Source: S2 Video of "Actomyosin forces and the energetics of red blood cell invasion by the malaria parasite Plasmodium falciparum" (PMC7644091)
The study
The authors make conditional mutants of the malaria parasite's myosin motors and of a motor light chain, and film merozoites (the roughly 1 µm stage that invades red blood cells) meeting human red blood cells, to ask which steps need motor force.

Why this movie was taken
It is an example from the line in which PfELC, the essential light chain of myosin A, can be deleted. These parasites were treated with rapamycin to remove PfELC. Late schizonts were held before egress with the inhibitor ML10, mixed with fresh red blood cells, washed and filmed at 37°C in PBS. Single-panel brightfield, 60x objective, recorded at 3 frames per second; no fluorescent marker is shown. The printed clock is in seconds, from 0 to 249. Scale bar 2 µm. Letters that appear in the frames are the authors' own event marks.

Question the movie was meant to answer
What do a merozoite lacking PfELC and the red blood cell it contacts do over time, and when does each change happen?

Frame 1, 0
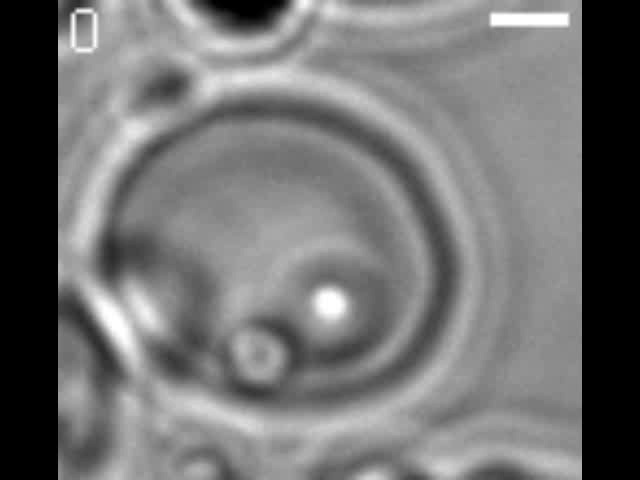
The system is an extracellular malaria merozoite meeting a human red blood cell, whose membrane sits on a flexible spectrin skeleton. Normally, the merozoite attaches, deforms the host surface and brings its apical end against the membrane. Its rhoptries then secrete RON proteins into the host, which AMA1 on the parasite binds to form a tight junction. Myosin A, anchored beneath the parasite's plasma membrane, pulls on short actin filaments coupled to surface adhesins and drives the parasite in, on average within 10 to 11 s (PMC4344246). The host often turns spiky (echinocytosis) afterwards. PfELC binds and stiffens myosin A's lever arm, and its loss nearly abolishes invasion (PMC7553781). The movie asks which steps survive: secretion and junction formation need little motor force, whereas strong deformation and entry should need more.

At clock 0 the host looks largely unperturbed, with a smooth, round rim and no spicules. A compact round body, of roughly merozoite size, lies over its lower margin and is probably the parasite; the small, bright, refractile spot beside it could be a second particle out of focus. The indented, distorted flank abuts a neighbouring cell, so I cannot yet credit it to parasite force. Brightfield alone cannot show whether the body is attached or which way its apex points.

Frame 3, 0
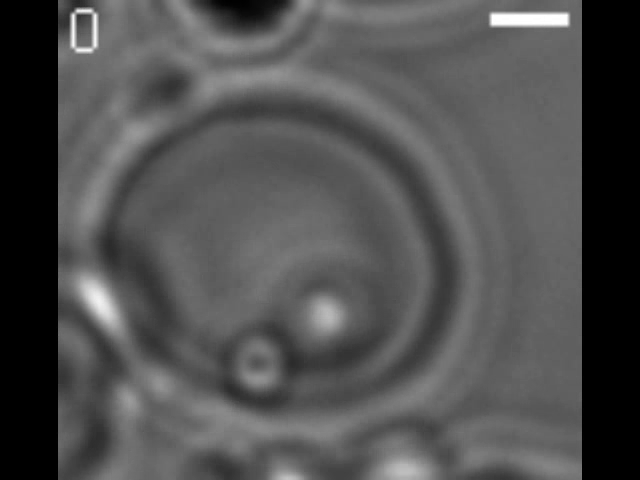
A mobile body beside the host's flank, more than the host membrane itself, probably explains the change there. The dark, inward-bowing arc and the bright patch inside it shrink to a bright streak and a thin dark band along the rim, leaving a flatter edge beside the neighbouring cell. A bright patch with a dark border is what an out-of-focus, merozoite-sized particle gives, as the refractile spot over the lower part of the host also does. The change takes about half a second at the recording's rate, although the clock still reads 0, and that suits free diffusion of a small body. A spectrin-backed membrane can also recoil this fast once a load is released, so a brief push is not excluded, but no parasite is clearly resolved pressing there.

The round body over the lower margin has shifted slightly toward the rim without shrinking or sinking in, so it gives no sign of entry. The rest of the host remains round and spicule-free, with no echinocytosis. The whole field darkens by about a third between the two frames, so small contrast changes say nothing about the cells.

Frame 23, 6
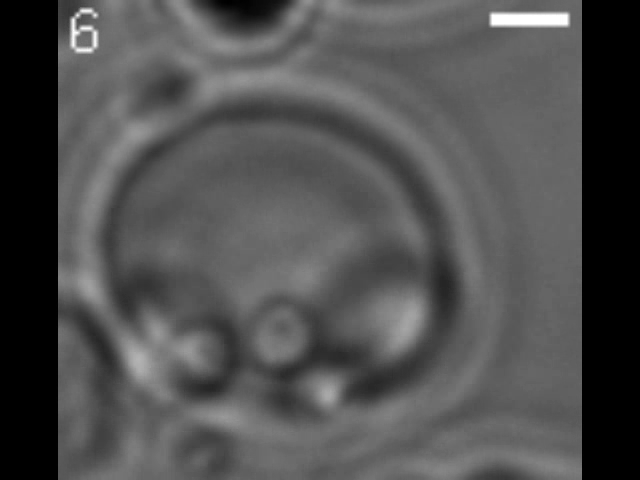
Several free bodies of merozoite size now jostle around the host and make brief, unsettled contacts, probably parasites released by a recent egress nearby that is not in view. Two ring-like bodies lie over the lower part of the red cell, a bright one sits at its lower margin, and another has come from outside the right flank to overlap that rim. They move a micron or two per second and keep changing direction, as diffusion of a 1 µm particle in PBS would predict, so neither motion nor encounter requires myosin A. Weak, reversible surface binding may slow some of them.

The contact beside the neighbouring cell brightens and darkens repeatedly as bodies pass, which supports a mobile body there and makes a host dent less likely.

The right-hand shading could be an out-of-focus parasite or a shallow dent; it has not yet persisted. The host stays round and spicule-free, with no committed attachment or entry evident.

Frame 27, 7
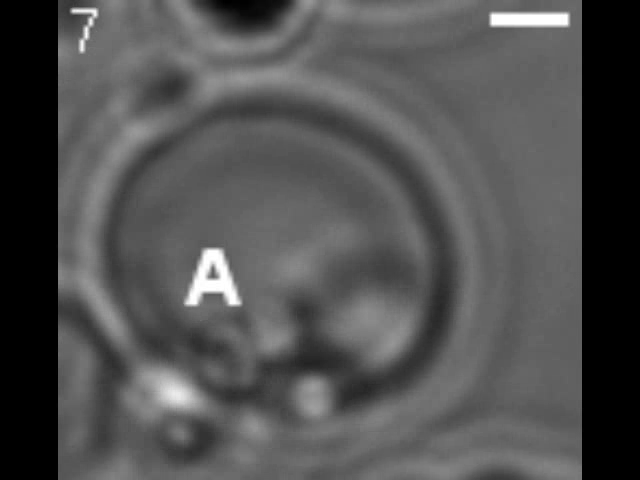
A merozoite has probably now begun attaching to the red cell. The authors' mark A, which I take to mean attachment, is already present when the clock reads 6 and stays over the left-hand of the two bodies on the lower part of the host. That body stays within about a micron of its earlier place, though its ring pattern becomes mottled, so it may be turning or changing height while loosely held. The other bodies keep moving or drifting out of focus.

First contact of this kind probably relies on surface ligands binding host receptors, which needs little motor force, so PfELC loss would not be expected to abolish it. About a second of staying put cannot by itself exclude slow diffusion, and the apex remains unresolved.

The host shows no lasting indentation at the marked site, and it remains free of spicules. The right rim is interrupted briefly and then continuous again, which favours a passing body over a sustained dent, although shading persists inside it.

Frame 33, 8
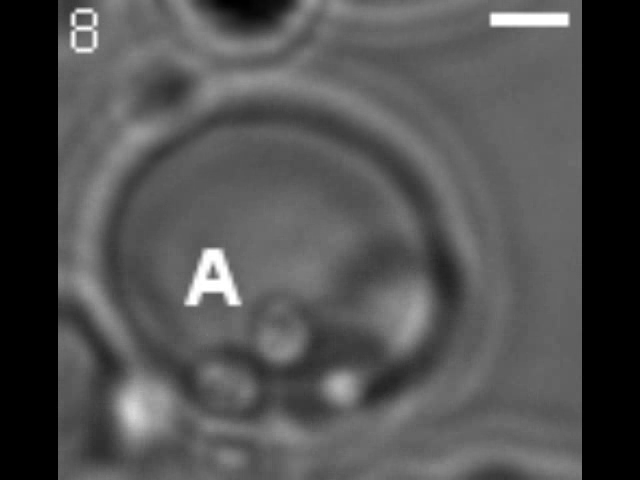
The marked merozoite stays near the red cell's lower margin while turning, which fits a loose tether that still lets it rotate. Its mottled profile resolves into an oval lying steeply to the rim. It then swings to lie nearly along the rim, most of that turn coming within about half a second, and shifts slightly outward. Brownian rotation of a 1 µm body is fast enough to do this, so the turn needs no myosin A and is not evidence of active apical reorientation. The apex is still unresolved.

The second merozoite stays close by and comes into sharper focus without clearly attaching.

The host's right rim breaks again, then closes with a slightly angular outward contour, while the shading inside it remains. That persistence weakens my passing-body reading: a lingering parasite or a local host deformation is now more plausible, though I can't separate them. The marked site shows no deep indentation, and the host has no spicules.

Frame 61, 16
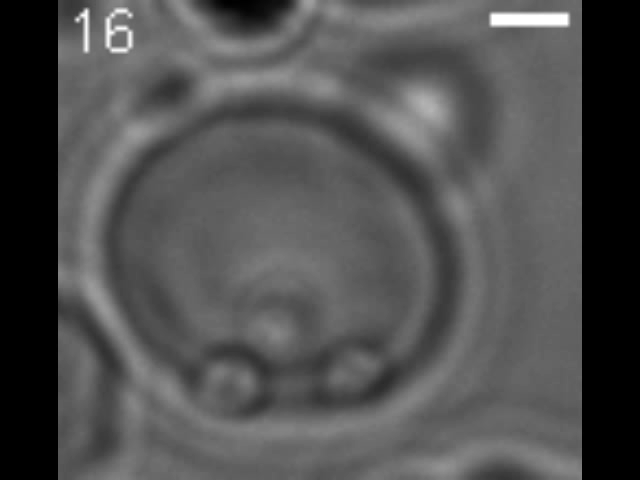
The marked merozoite now looks tethered to the red cell. It stays within roughly half a micron of the lower margin for about 8 s, when a free 1 µm body would be expected to wander several microns. It still turns and changes profile, ending rounder with a dark outline that merges with the host rim. Surface ligand binding could explain this hold without myosin A, so adhesion seems to survive PfELC removal. The A disappears while the parasite stays, so its loss does not mean detachment.

The second merozoite also lingers but blurs, probably changing height. A third moves along the lower margin, then settles beside the rim and rotates.

The right-flank shading leaves with a body that crosses to outside the upper rim, and the flank becomes smooth, so my earlier local-deformation alternative was probably wrong. The host edge looks flattened between the two lower parasites, but overlapping outlines could produce that. No deep wrapping, entry or spicules are visible.

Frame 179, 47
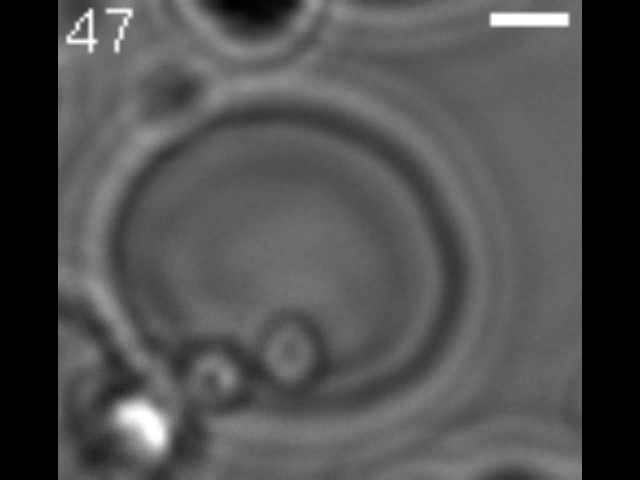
The marked merozoite keeps its hold on the red cell, now for about 40 s since the A appeared, but does not enter. Untreated parasites usually take about 10 s to start entering and 10 to 11 s more to finish (PMC4344246), so the delay fits a weakened myosin A stroke, although one parasite cannot prove it. From 24 to 25 its ring blurs and moves about 0.9 µm inward while the host rim runs smoothly outside it and the far rim shifts outward by about 0.1 µm. By 26 it is back at the rim as an oval. The host may have rocked or been tugged briefly at this contact. From about 37 to 47 the merozoite shows a steadier ring with a dark centre and lies slightly farther outward. It may be settling end-on and held more tightly, but the apex is unresolved. The host's dark outline curves over its inner side, either a shallow indentation or overlapping edges.

The second merozoite stays beside it, probably tethered too. The third leaves the rim by 21 and the host edge there is smoothly curved, so the earlier flattening was either optical or reversible. A bright refractile clump drifts up to the neighbouring cell, possibly hemozoin-containing egress debris. The host has no spicules.

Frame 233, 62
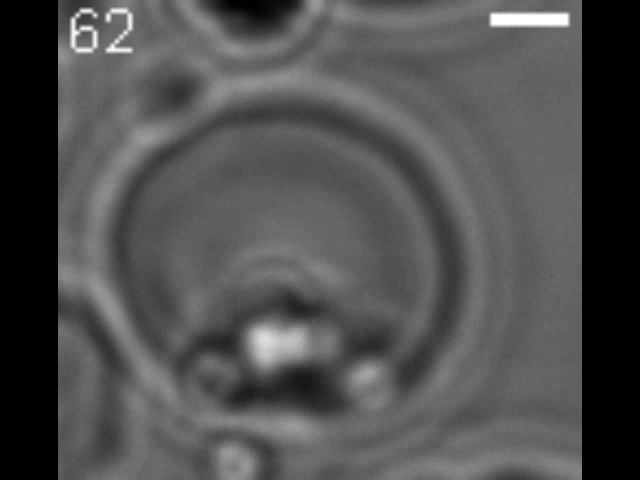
The marked merozoite probably keeps its tether to the red cell through a mechanical disturbance. The refractile clump leaves the neighbouring cell, passes over the merozoite between clock 53 and 61, then moves on over the lower part of the host. A dark-rimmed body of the right size is glimpsed at the old site at 55 and 59 between the clump's lobes, and a ring stands there again at 62 within a fraction of a micron. It is most simply the same parasite, although the overlap means a replacement can't be excluded. A hold that survives such jostling would fit several ligand bonds, or even a tight junction, neither of which needs a strong myosin A stroke. About 55 s after the A, it still shows no progressive sinking or narrowing that would indicate entry.

The clump carries several bodies and moves about 4 µm in 15 s, probably drifting with local fluid as egress debris, perhaps with merozoites stuck to it. The second merozoite blurs from 52 and is hidden by the end, so its attachment is now uncertain.

The host's visible rim stays smooth and spicule-free; its obscured lower edge can't be judged for indentation.

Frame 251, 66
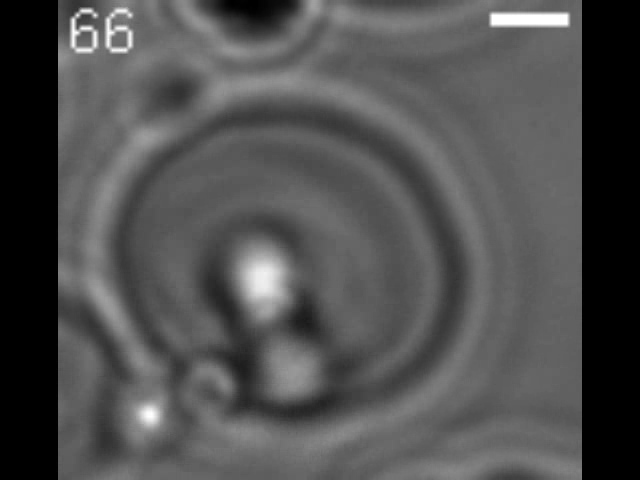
The ring-like merozoite, most likely the marked one, probably stays tethered to the red cell while everything around it moves. It shifts only about 0.3 µm in 4 s. Its ring blurs when the clump swings against it but returns each time, which strengthens the reading of a lasting adhesion. About 59 s after the A it still shows no narrowing or inward progress. Adhesion without entry fits a weak myosin A stroke, but failure to orient or form a junction would look the same.

The clump pivots from along the host rim to pointing inward within about a second, then shows two distinct bodies, one farther over the cell. It is probably a loose aggregate tumbling by Brownian motion or flow. The body at its right flank is no longer separate by 65. Another outside the lower rim moves about 2.5 µm into the gap beside the neighbouring cell.

The host's lower edge, now clearer, curves smoothly without a deep lasting dent, so the clump's contact has not visibly deformed it permanently. There are no spicules.

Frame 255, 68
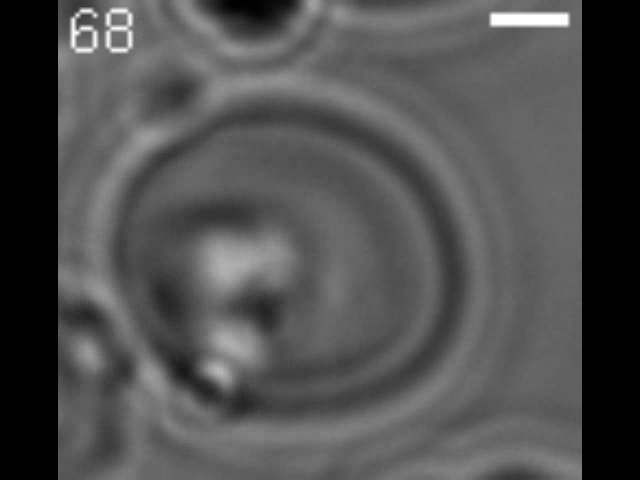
The marked merozoite probably keeps its hold on the red cell, but its position against the rim changes. At 67 it is still a ring, now with a thick dark border on its outer side. By 68 it has become a bright spot backed by a dark band along the host margin, about 0.3 to 0.4 µm farther inward. A tethered parasite rolling or tilting onto the host's face would look like this and need little myosin A force. Local indentation or the first step of entry is possible, but there is no constriction or sustained progress, and a small height change could also alter its contrast.

The clump resolves into at least three lobes and turns, bringing its lower body about 1.5 µm toward the marked merozoite until the two nearly touch. That approach could have pushed the parasite, and may confuse the two outlines. The free body in the gap moves about 2 µm onto the neighbouring cell, so it was not firmly held by this host.

The host's remaining rim stays smooth, with no spicules about a minute after the A.

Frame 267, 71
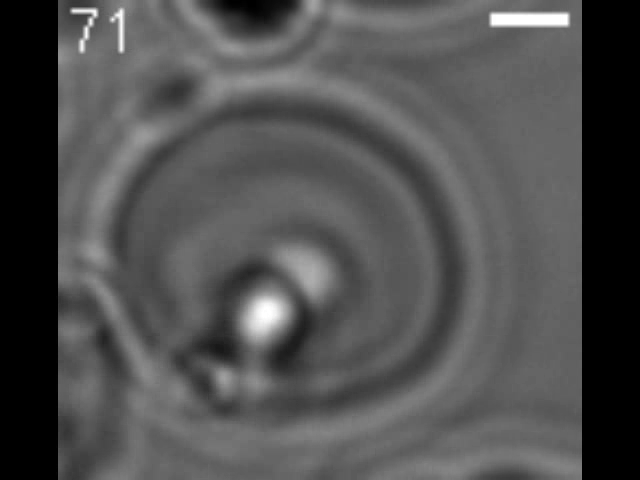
The marked merozoite probably keeps its tether to the red cell, but it makes no progress inward. The shift seen at 68 reverses within less than a second: the ring returns straddling the rim, so that shift was a roll or a height change and not the first step of entry. Its outline then comes and goes as the clump passes over it, and by 71 a mottled body still lies at the same place, about 64 s after the A.

The clump swings one lobe about 2 µm outward across the rim by 69 and draws it back by 71, becoming a compact bright body with a second lobe beside it. Its centre hardly travels while the lobes turn, so one of its merozoites may have bound the host or the marked parasite, although slow tumbling remains possible. The body over the neighbouring cell leaves or loses focus by 70.

The host's lower rim is partly hidden, but elsewhere it shows no lasting dent or spicules.

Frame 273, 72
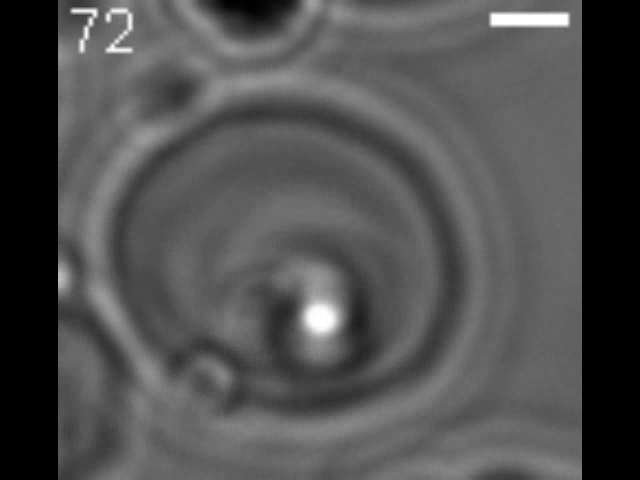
The marked merozoite still appears bound to the red cell about 65 s after the A, and the clump's departure leaves it behind. As the clump clears, the mottled body resolves again within a second or so as a ring with a darker centre, at the same place on the rim. The host's dark outline arches over its inner side much as it did near clock 47. That recurrence makes a small dimple or partial wrapping a little more plausible. Adhesion alone could bend the membrane this far without much myosin A force, but overlapping outlines remain possible, and the parasite neither sinks farther nor narrows.

The clump stretches into a rod, then swings its bright lobe about 1.5 µm away along the lower part of the host, mostly within the last half second. The faint link to the marked merozoite is gone, so my suggestion that they were bound together is weakened. Tumbling, perhaps about a host contact, fits better. The host shows no spicules.

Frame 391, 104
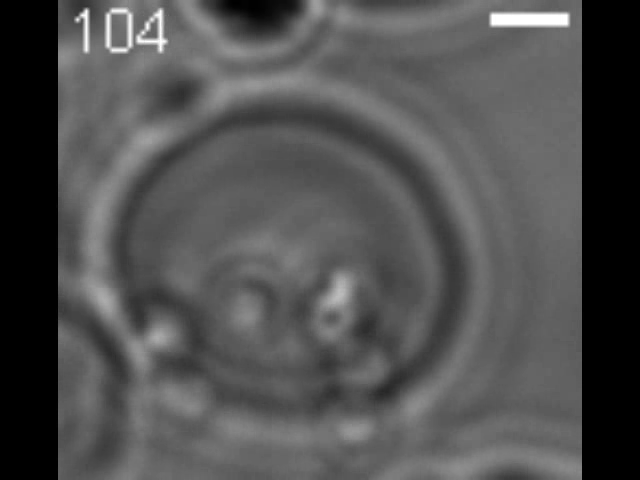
The marked merozoite probably keeps its hold on the red cell to about 97 s after the A, without entering. It alternates between a sharp ring and a blurred disc while wandering less than about a micron, ending slightly farther out. This looks like an elastic, rocking tether rather than traction into the host, consistent with adhesion outlasting a weakened myosin A stroke, though failed orientation or junction formation remains possible.

The clump loosens into a chain of bodies by 78. One of them lies near the lower rim, slides about 2 µm along it by 88 and then lingers, so it has probably tethered too; another joins just outside it by 98. A blurred body over the host stays near one place from 83, perhaps bound to its face. A bright body beside the left flank at 98 is probably the one next to the marked merozoite at 104.

There the host's dark edge bends inward around both bodies, a shallow dent or overlapping outlines. No spicules appear.

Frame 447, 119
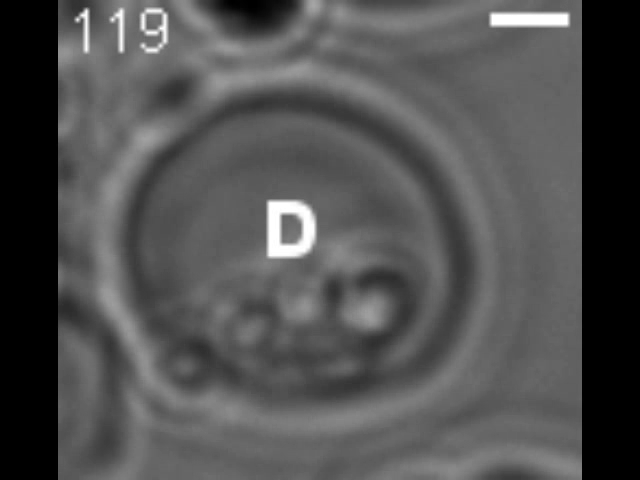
The red cell now makes its first marked deformation, and the merozoite held since the A is probably part of it. The authors' D, which I take to mean deformation, appears at 114, about 108 s after the A. From 115 the host's far rim moves outward, by about 0.3 µm at 118, and its left rim moves inward about as much, while the neighbouring cells stay still, so the host is being shifted or rocked. The marked merozoite sits outside the lower-left margin until 115, then travels about 1.3 µm inward and by 118 is a small dark ring within the host's edge, which bulges around it. It may be partly wrapped, or the host may have rolled over it. Residual motor pull without PfELC or adhesion alone could do this; simulations suggest passive adhesion can bend the membrane (PMC7269671).

Bodies over the right-hand part of the face have also gathered with those at the lower rim. By 116 the lower margin flattens with fold-like shading, and by 119 a thick dark crescent cups the group's largest body. The D could refer to these as well.

The bright body on the left flank leaves and the flank becomes smooth, so the dent I suggested there at 104 was probably overlap. I see no clear entry or spicules.

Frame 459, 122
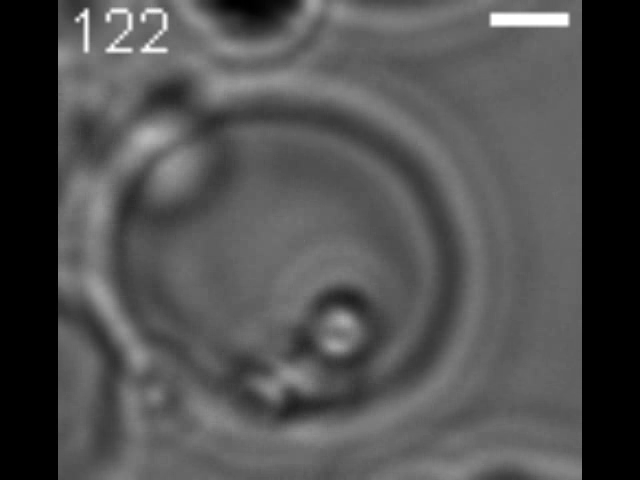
The red cell recoils from its first deformation. Between 119 and 121 the far rim returns by about 0.3 µm, and the marked merozoite moves back about 1.3 µm to the outer side of the lower-left margin. It reappears there as a small ring, so the wrapping or rolling seen at 118 was reversible and not entry, and its tether held. A return within two seconds fits an elastic, spectrin-backed membrane released from a load.

At the lower rim the bending lasts a little longer and becomes more local. The largest body moves about 1 µm toward the lower margin, and its dark crescent closes into a nearly complete ring by 122. The host membrane may be cupping it, but a height change could also close the ring, and no constriction shows entry. Smaller bodies gather into a tight knot where the host edge turns dark and angular, while the lower-left flank flattens. The D goes by 122 with this knot still in place.

Another bright body travels up the left flank and stops at the upper-left rim by 120. A bright patch with a dark border then appears inside, perhaps a new shallow dent or an out-of-focus parasite sliding onto the host. I see no spicules.

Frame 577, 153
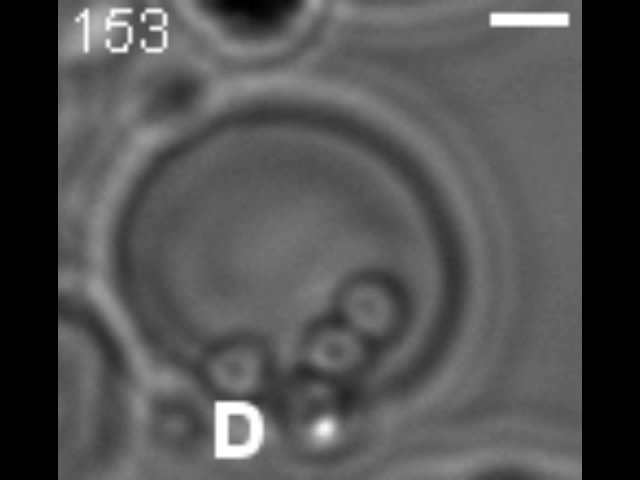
The red cell now holds several merozoites for tens of seconds and bends only briefly and locally, without taking any in. The tight group opens by 132 into separate bodies. The two over the lower-right face then stay nearly in place for 20 s, a grip that surface adhesion could supply with little myosin A force. The thick ring at 122 thins by 127 and later gives way to this pair, so it was probably height, overlap or transient wrapping rather than progressive cupping.

The marked merozoite probably stays outside the lower-left margin, though it is blurred from 126 to 132. Twice, near 127 and 144, the host's edge beside it draws inward and recovers within a second or two. These tugs are unmarked and do not move the far rim, so they look like weaker versions of the bout at 118.

Another merozoite at the lower margin rocks about half a micron outward, then back, with a dark edge arching over its inner side. The authors' D returns near it by 153. A refractile body swings about 2.5 µm along the rim and returns, so is only loosely held.

The upper-left patch slides about the host and leaves by about 146: an out-of-focus body, not a dent. Spicules remain absent.

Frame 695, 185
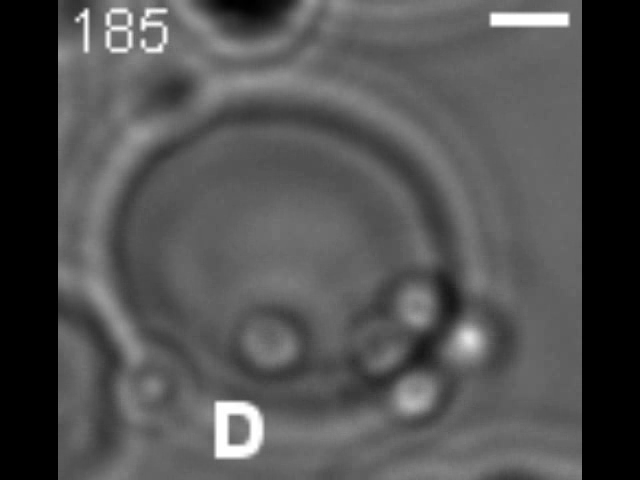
The red cell deforms and recoils twice more where the marked merozoite is held, and no parasite is committed to entry. With the D on from 153 to 161, the host's lower-left edge draws in by about 0.3 µm at 156 to 157, then recovers. The D returns at 175. Within about two seconds the marked merozoite moves more than a micron inward and becomes a dark ring inside the bulging lower-left edge, while the far rim shifts outward by about 0.2 µm, much as at 118. Both are back by 182. These bouts tie the D to this site in time, although the mark does not name a parasite. Residual myosin A pulling and slipping, or adhesion wrapping and peeling, could both produce them.

The lower-margin merozoite moves about 1 µm onto the host's face by 164 and lingers there, probably tethered, without constricting. Its dark border travels with it, so the arch at 153 was mostly its own outline.

The cluster at the lower-right rim regroups repeatedly, which suggests reversible holds. The rim is angular around it at 159 and smoother by 166. By 185 four bodies straddle it, two over the host and two outside, with a dark angular pinch between them. About 178 s after the A, I see no entry or spicules.

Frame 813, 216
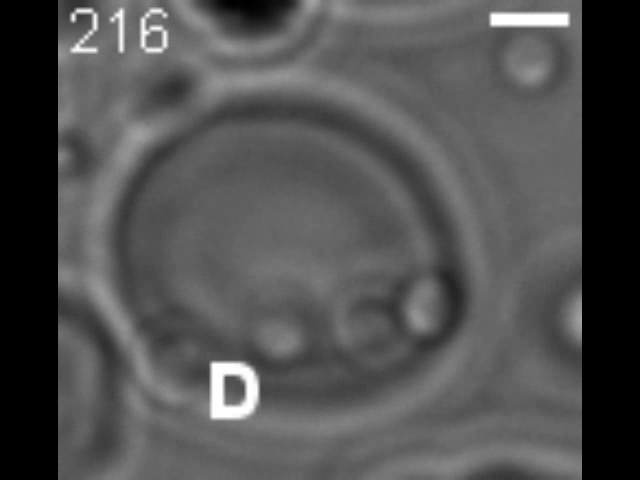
The red cell goes through two more reversible bouts at the lower-left contact, and four parasites keep contact without entering. The marked merozoite sits outside the host's edge until 196. At 197 to 198 it is briefly a dark ring within that edge, and the far rim shifts outward by 0.1 to 0.2 µm; then both return. This bout carries no mark. From 200 to 214 the merozoite is a larger, brighter disc overlapping the rim. The D returns at 215, and by 216 a mottled body lies about 1 µm farther in with the host margin bulging around it. Membrane wrapping, rolling of the host or residual motor pull could explain this. Similar bouts at 118 and 178 reversed within seconds, so it is not yet entry.

By 190 the two outer bodies have left the lower-right rim and the dark pinch between them has gone. The rim does not become fully round: it still turns an obtuse corner, with a thick dark edge, around the outer of the remaining pair. That parasite and the lower-margin merozoite stay within about half a micron for most of 31 s, a lasting adhesion that should need little myosin A force.

Another body distorts the upper rim between 191 and 211, which is smooth by 216, so that hold was transient. About 209 s after the A, no entry or spicules appear.

